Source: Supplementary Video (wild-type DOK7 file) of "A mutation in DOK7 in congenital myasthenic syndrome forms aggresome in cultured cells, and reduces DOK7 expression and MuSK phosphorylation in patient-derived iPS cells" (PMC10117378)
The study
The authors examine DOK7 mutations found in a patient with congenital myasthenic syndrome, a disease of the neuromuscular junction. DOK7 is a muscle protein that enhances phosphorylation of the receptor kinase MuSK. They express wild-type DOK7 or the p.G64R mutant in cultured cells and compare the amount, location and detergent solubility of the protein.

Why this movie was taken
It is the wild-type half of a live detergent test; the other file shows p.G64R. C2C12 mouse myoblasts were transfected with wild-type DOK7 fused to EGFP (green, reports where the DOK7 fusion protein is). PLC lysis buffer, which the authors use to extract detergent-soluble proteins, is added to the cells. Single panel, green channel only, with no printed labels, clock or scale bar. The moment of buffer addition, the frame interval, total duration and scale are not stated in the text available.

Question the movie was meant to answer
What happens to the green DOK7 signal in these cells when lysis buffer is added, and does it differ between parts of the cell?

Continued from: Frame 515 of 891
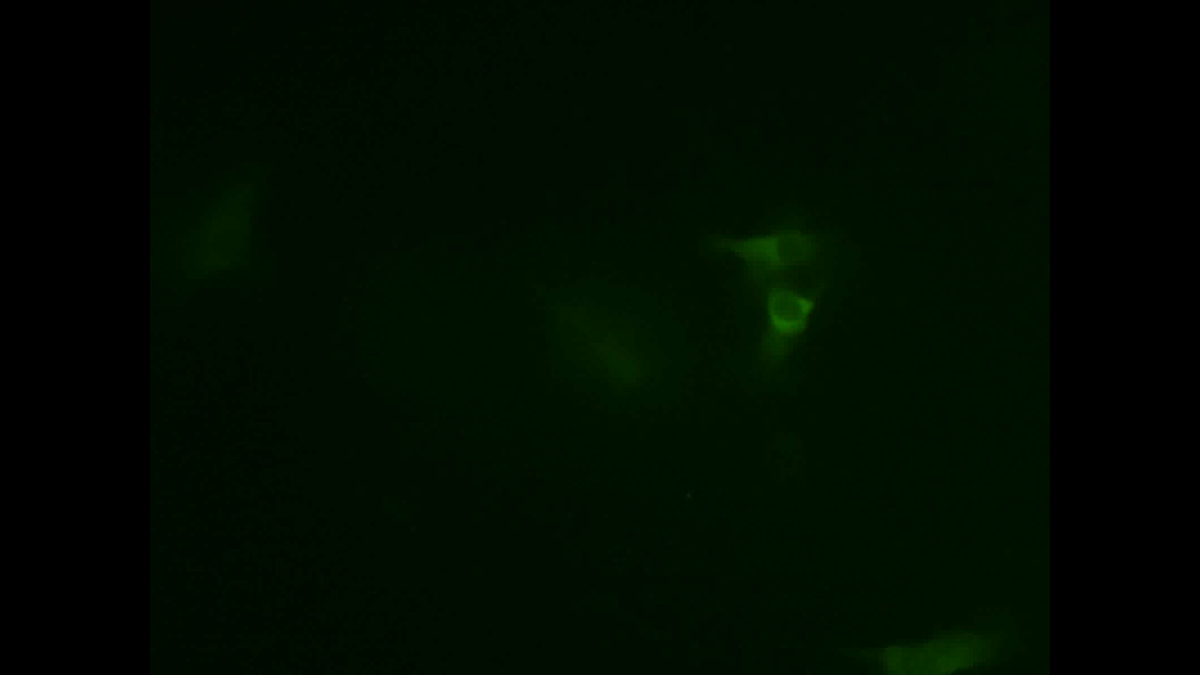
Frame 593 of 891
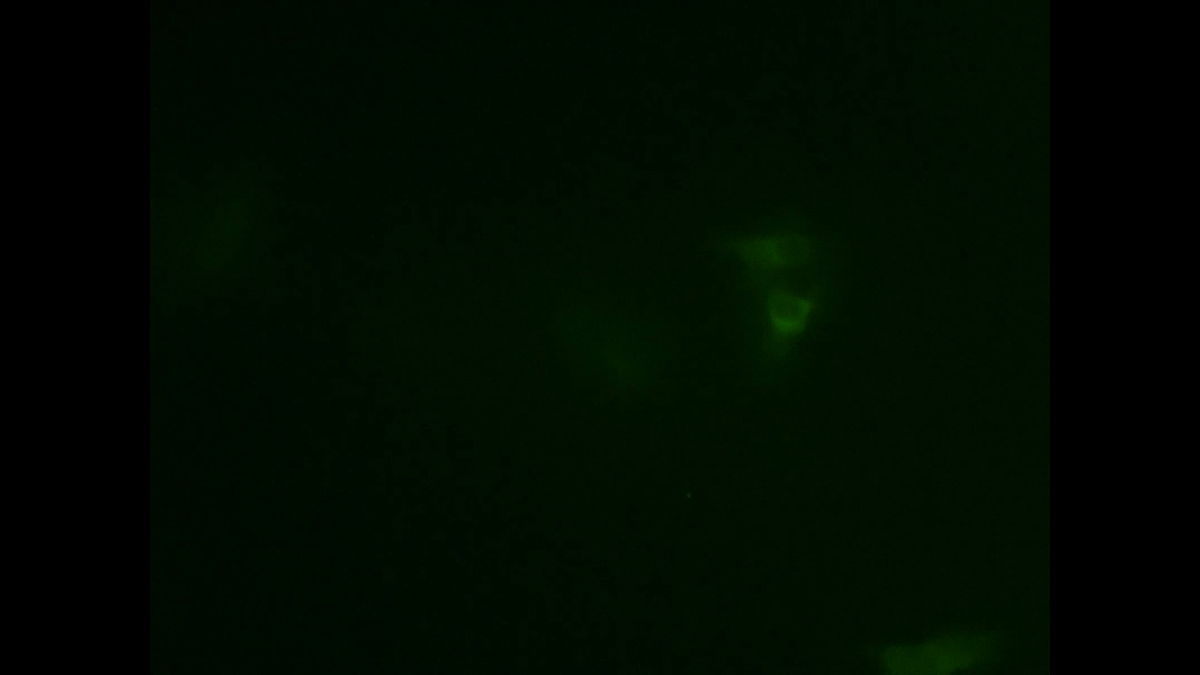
The myoblasts keep losing DOK7 gradually, including the most retentive cells. In the pair, the upper cell loses about a further third of its signal, mostly along its process, leaving a blurred patch at the process base. Its nuclear outline nearly disappears because the surrounding cytoplasm has dimmed, with no sign of the nucleus filling. The lower cell's perinuclear ring thins unevenly: DOK7 lasts longest on the side toward the tail, while the bright corner and the side facing the upper cell fade faster, around a still-dimmer nucleus. That pattern suggests a more tightly held perinuclear fraction, though thicker cytoplasm would also outlast its surroundings.

The central and far-side cells become faint hazes without internal structure, and the weak patch below the pair is no longer distinguishable. The cell cut off by the field edge dims by nearly a fifth, less than the upper cell or the corner but about as much as the tail-side cytoplasm, so bleaching could explain the slowest losses and not the fastest. Because the pair is softening too, some of its apparent loss may come from lifting or swelling. The earlier "retained" pool now looks mostly slow to leave rather than permanently insoluble.

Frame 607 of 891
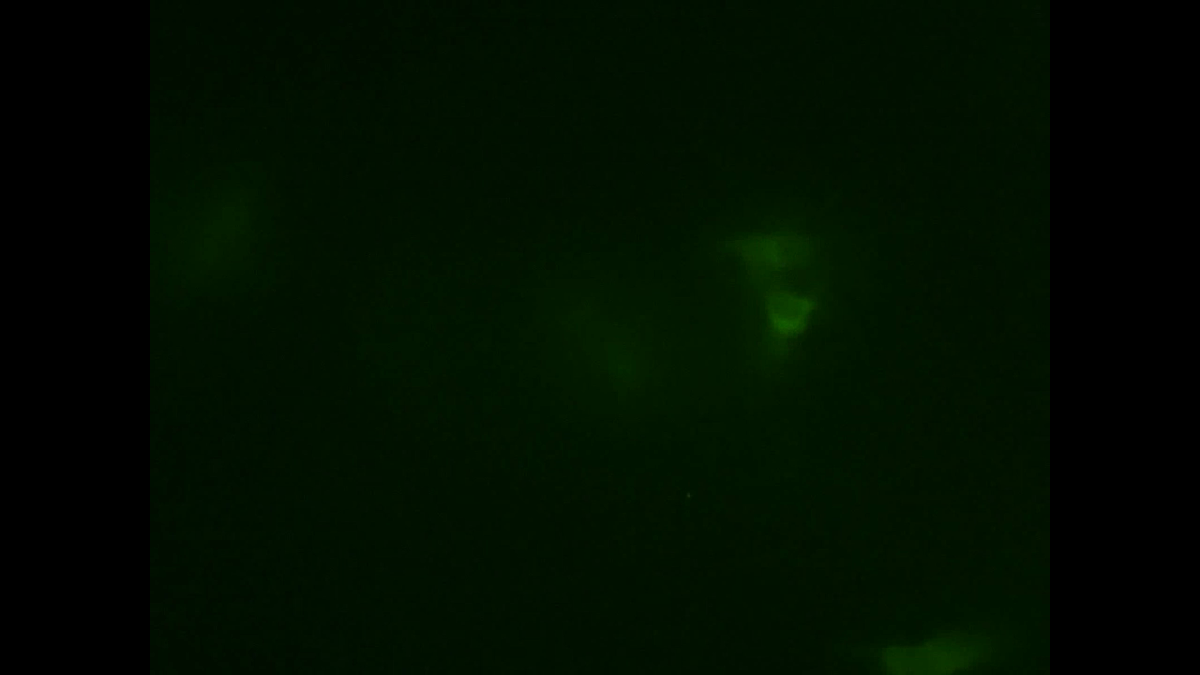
The myoblasts release no clear amount of DOK7 over this short stretch. The whole field darkens briefly, and the cells regain their signal in the same places and end about a fifth to a third brighter than before, with the medium rising too. That is an illumination or exposure change, and the extra brightness is not DOK7 returning.

The lower cell of the pair still holds most DOK7 at the side of its nucleus facing the tail, with the corner now a weaker extension, while the upper cell keeps its blurred patch at the process base. This fits a slowly extracted perinuclear fraction, although thick cytoplasm remains possible. The lower nucleus contrasts less with its surroundings, but fine detail is smoothed here, so this does not establish that DOK7 has entered it.

The central and far-side cells remain detectable as broad hazes, so their DOK7 is not fully gone; whether it is bound residue or out-of-focus cell material is unclear.

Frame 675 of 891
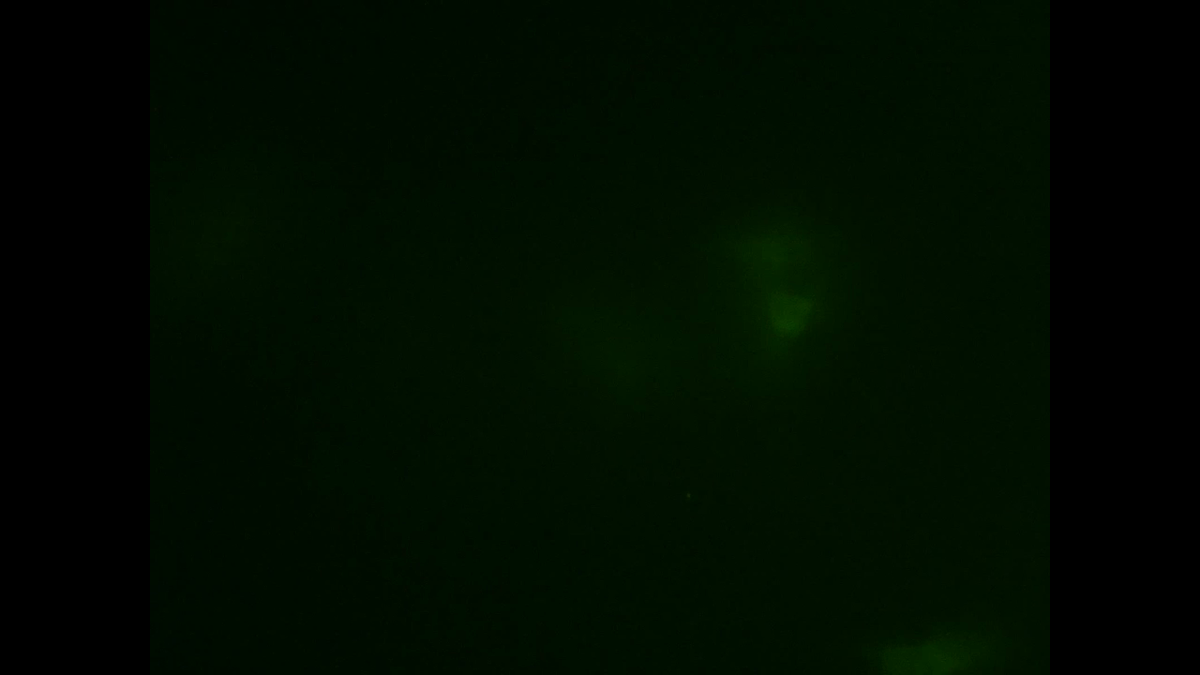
The myoblasts continue their gradual loss of DOK7, and the most retentive perinuclear pool is now clearly going. Part of the dimming is the fading of the preceding whole-field brightening; against the level before it, the lower cell's tail-side cytoplasm is down by about a third and its nuclear region by about a fifth. The ring therefore flattens into a compact, nearly even patch. Because the nuclear region also dims, this is loss from the surrounding cytoplasm, with no sign of DOK7 filling the nucleus. The patch may combine faint nuclear DOK7 with residue above and below it.

The upper cell's process base blurs into a haze, and the central and far-side cells are barely detectable. Softening borders suggest that swelling or lifting adds to the apparent loss.

The cell at the field edge dims by about a fifth over the same period, as much as the lower cell's nuclear region. Slow extraction still fits the staggered losses, but bleaching or falling illumination could explain the shared part of this decline.

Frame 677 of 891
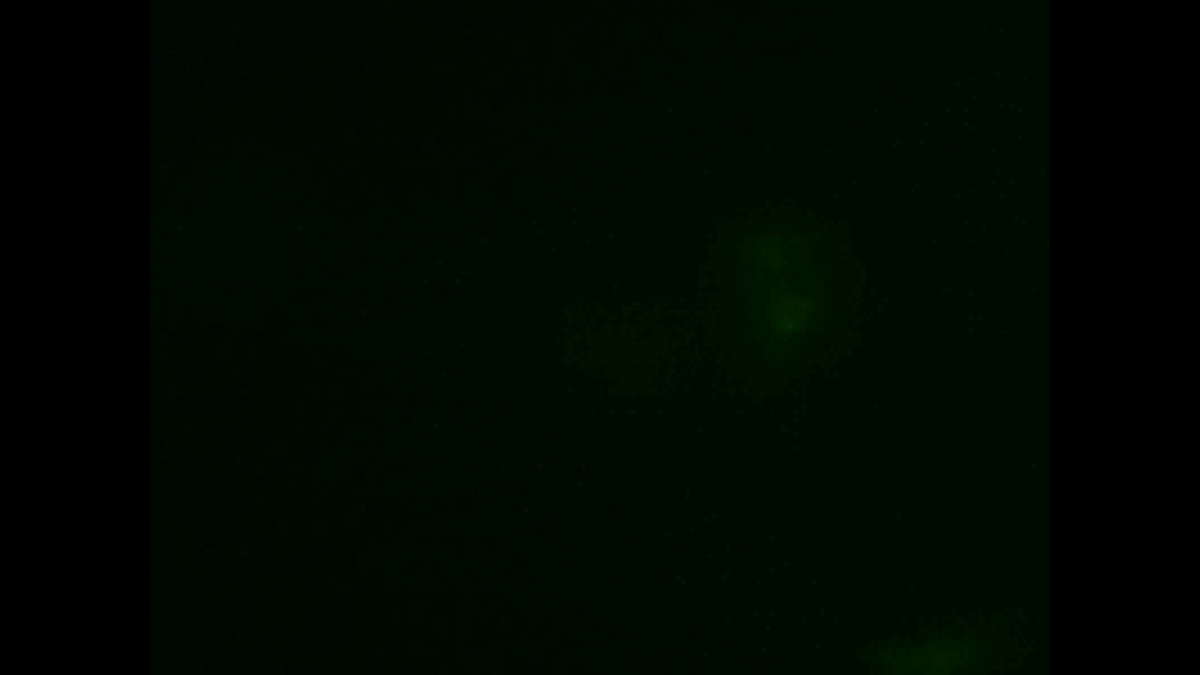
The myoblasts show no identifiable release of DOK7 here. All cells and the background darken together within a single frame, after a long decline that was gradual. Extraction should proceed at each cell's own pace and would not dim the empty medium at the same instant, so a change in illumination, exposure or encoding is the likelier cause.

The remaining DOK7 keeps its order and place: the compact patch at the lower cell's nucleus is still the strongest part of the pair, the upper cell's process base is a weaker haze, and the cell at the field edge is still detectable. The far-side cell is no longer distinguishable, but it was already so close to background that this does not show its last DOK7 leaving. The broad, ragged borders around the pair and central cell come from coarse encoding of faint signal, and are not evidence of swelling or of a spreading cloud of released protein.

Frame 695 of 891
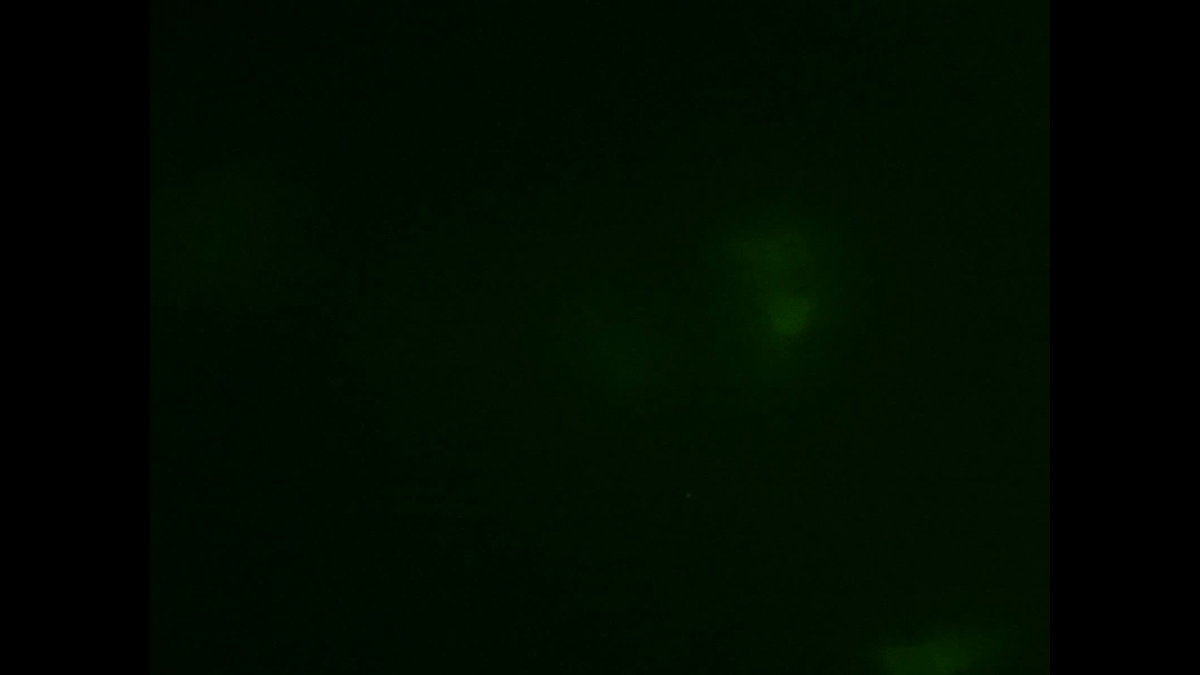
The myoblasts show no clear further release of DOK7. Cells and medium brighten together within a few frames and then hold nearly steady. Extracted protein would not return to its old positions, so this recovery confirms that the preceding sudden drop came from illumination, exposure or encoding. The far-side cell reappears as a faint haze, so it had not lost its last DOK7, and the central cell also remains barely detectable.

The lower cell of the pair keeps the strongest residue, a compact, nearly even patch at the nucleus, while the upper cell holds a haze with a weak concentration near the base of its process. The old pattern of bright cytoplasm around a dark nucleus is gone. What persists could be DOK7 bound to insoluble material on or around the nucleus, or a small nuclear pool slow to escape; widefield blur cannot separate these. The slight rise in the medium is no evidence of released DOK7, because it came with the overall brightening.

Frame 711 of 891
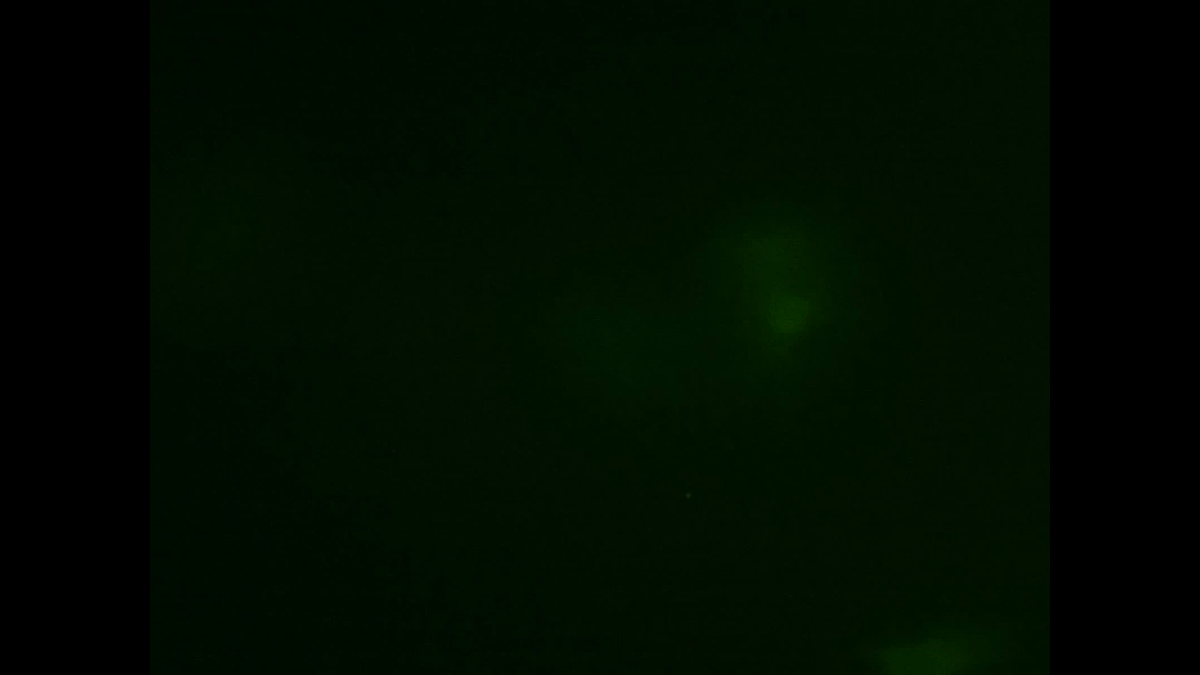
The myoblasts show no clear further release of DOK7. Cells and medium brighten together for a few frames and dim again, so this is a change in illumination or exposure, not protein leaving and returning.

The brighter moment does show what the cells still hold. The upper cell of the pair keeps a weak concentration at the base of its process, with signal running along its edge toward the lower cell. The central and far-side cells also stand out as broad hazes in their old positions. Their DOK7 is therefore nearly, but not completely, lost from view.

The lower cell's compact patch stays in place and remains the pair's strongest signal, which fits a small DOK7 fraction that resists extraction at or around the nucleus. A hint of a darker centre appears only briefly and is too faint to show whether the nucleus is still DOK7-poor. Softer edges at the end come with the dimmer image, and do not establish swelling or release.

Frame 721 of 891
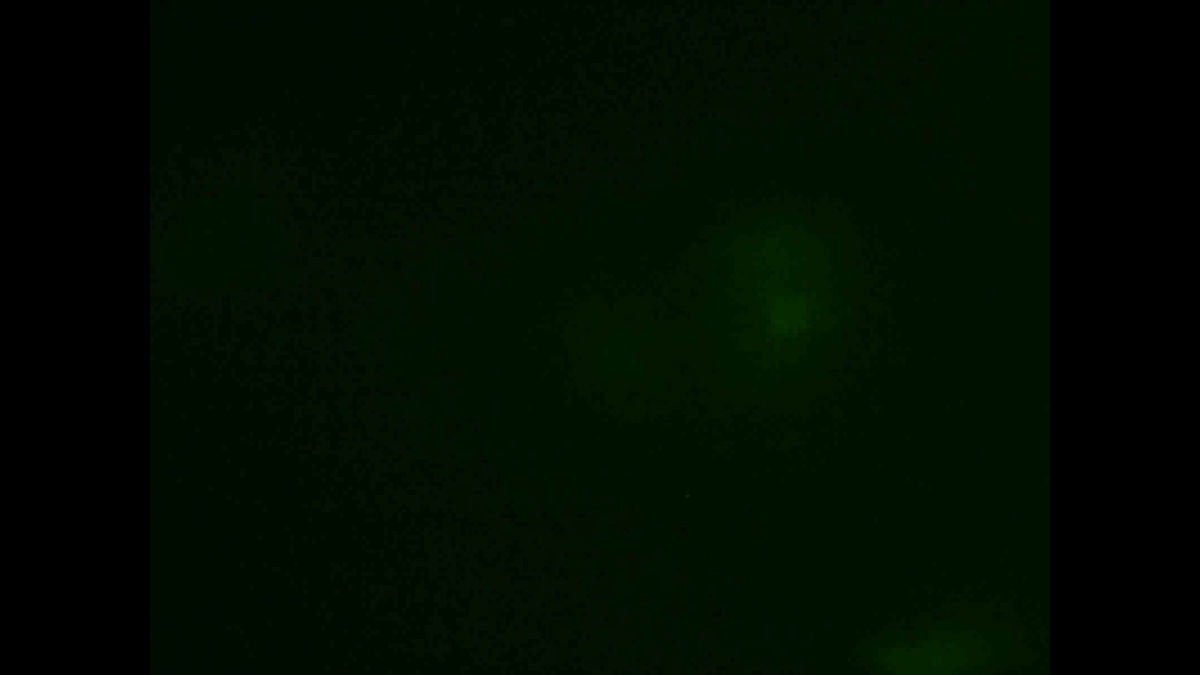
The myoblasts show no clear further release of DOK7. Cells and medium darken together, stay dark for several frames and then recover abruptly with the signal in its old places, so this is another illumination, exposure or encoding change.

While the field is dark, only the largest residues stay visible: the lower cell's compact patch at the nucleus, the upper cell's weaker concentration near its process base, and a trace of the cell at the field edge. The central and far-side cells drop out of view but return as faint hazes, so they had not just lost their remaining DOK7. Because both residues in the pair keep their positions, they are probably still attached to the cell remnants, as expected for DOK7 held on insoluble material, although slowly escaping protein is not excluded. The broad, ragged halo around the pair after recovery is coarse encoding of faint signal, and does not show released DOK7 spreading.

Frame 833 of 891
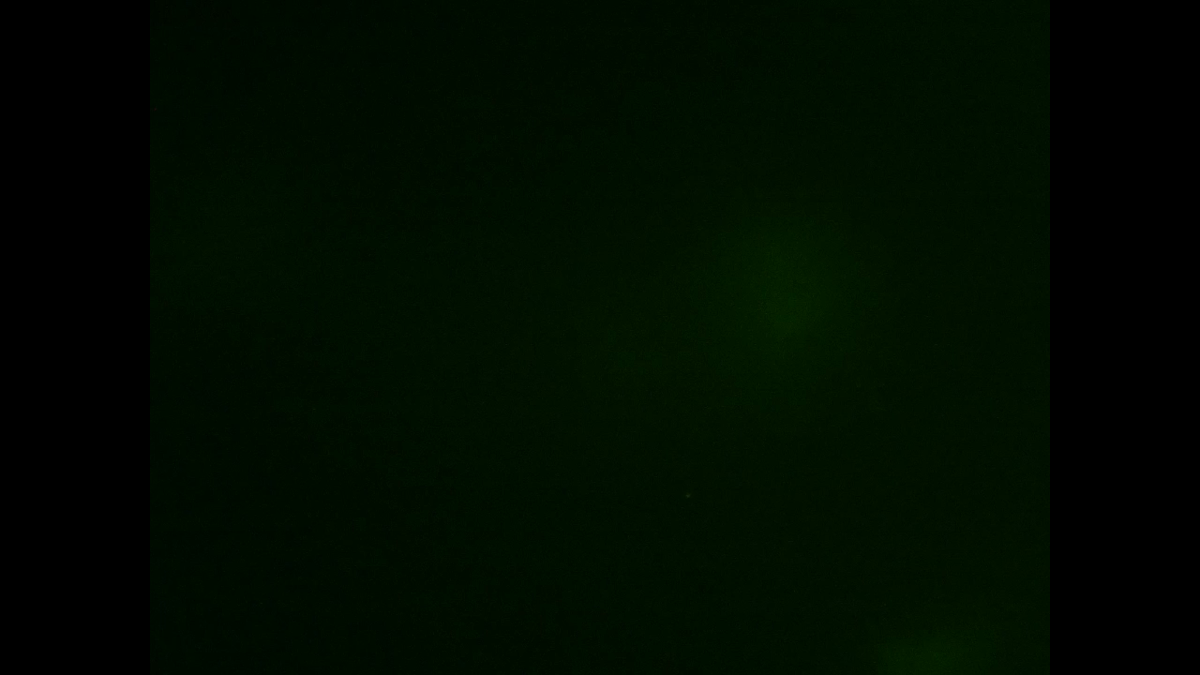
The myoblasts lose about two-fifths of the DOK7 signal that had remained visible in the pair, in a slow decline with no abrupt step. The lower cell's compact patch at the nucleus, the last distinct structure in the pair, fades steadily and loses its edge. By the end it merges with the upper cell's weak signal into one broad haze. The central and far-side cells, already very faint, change little.

The earlier suggestion that this patch was DOK7 held on insoluble material now looks weaker: it was probably slow to leave rather than permanently anchored, as expected for protein released from weak binding sites or from a dense perinuclear remnant. A small resistant fraction may persist in the haze.

The cell at the field edge dims by the same proportion, so bleaching or falling illumination could account for most of this stage of the loss. The spreading blur also fits the remnants loosening or lifting. No cloud of released DOK7 appears in the medium, where it would be quickly diluted.

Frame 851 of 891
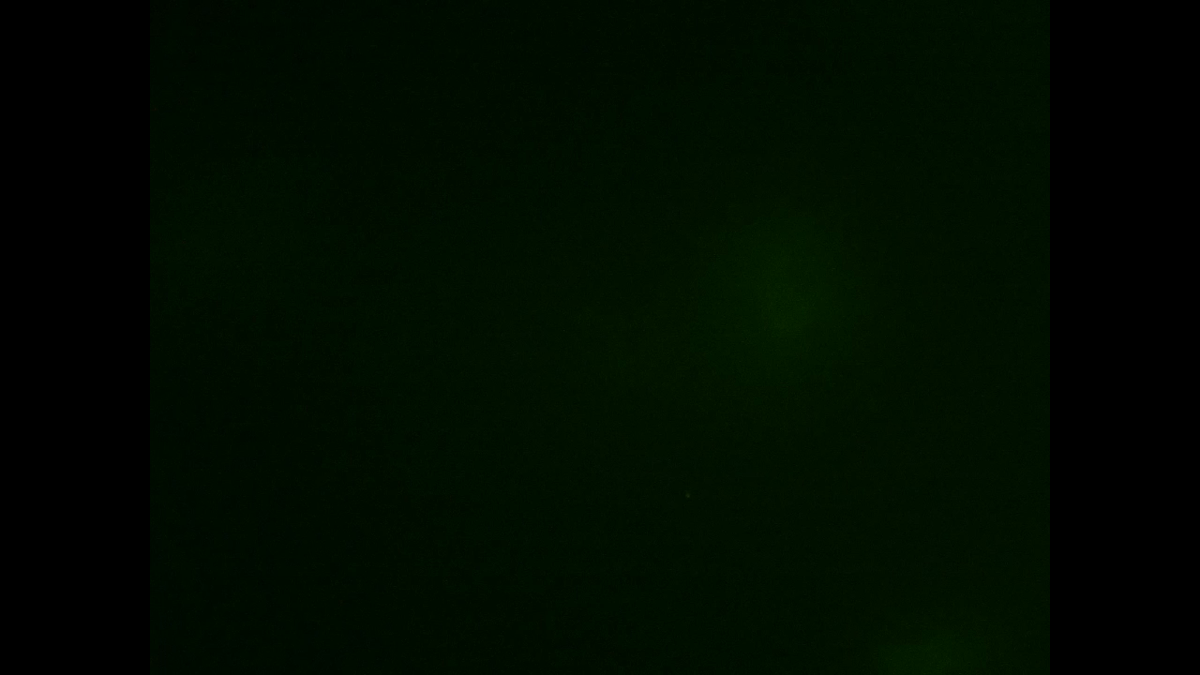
The myoblast remnants show no clear further release of DOK7 over this short stretch. The pair keeps one broad haze, strongest where the lower cell's nucleus lay, and the cell at the field edge stays detectable; any dimming is no larger than the fluctuation between neighbouring frames. The haze briefly looks like a sharper-edged disc, but this comes and goes with coarse encoding and does not show a nucleus reappearing.

The position of the haze suggests that the pair's remnant is still attached, since a drifting remnant or a released cloud would probably have moved or dispersed. What keeps the signal there remains open: a small DOK7 fraction on insoluble material, protein still leaving slowly, or faint cell autofluorescence, which becomes a serious alternative at this level. No nucleus or cytoplasm can now be told apart, so the frames no longer show which compartment holds the residue.

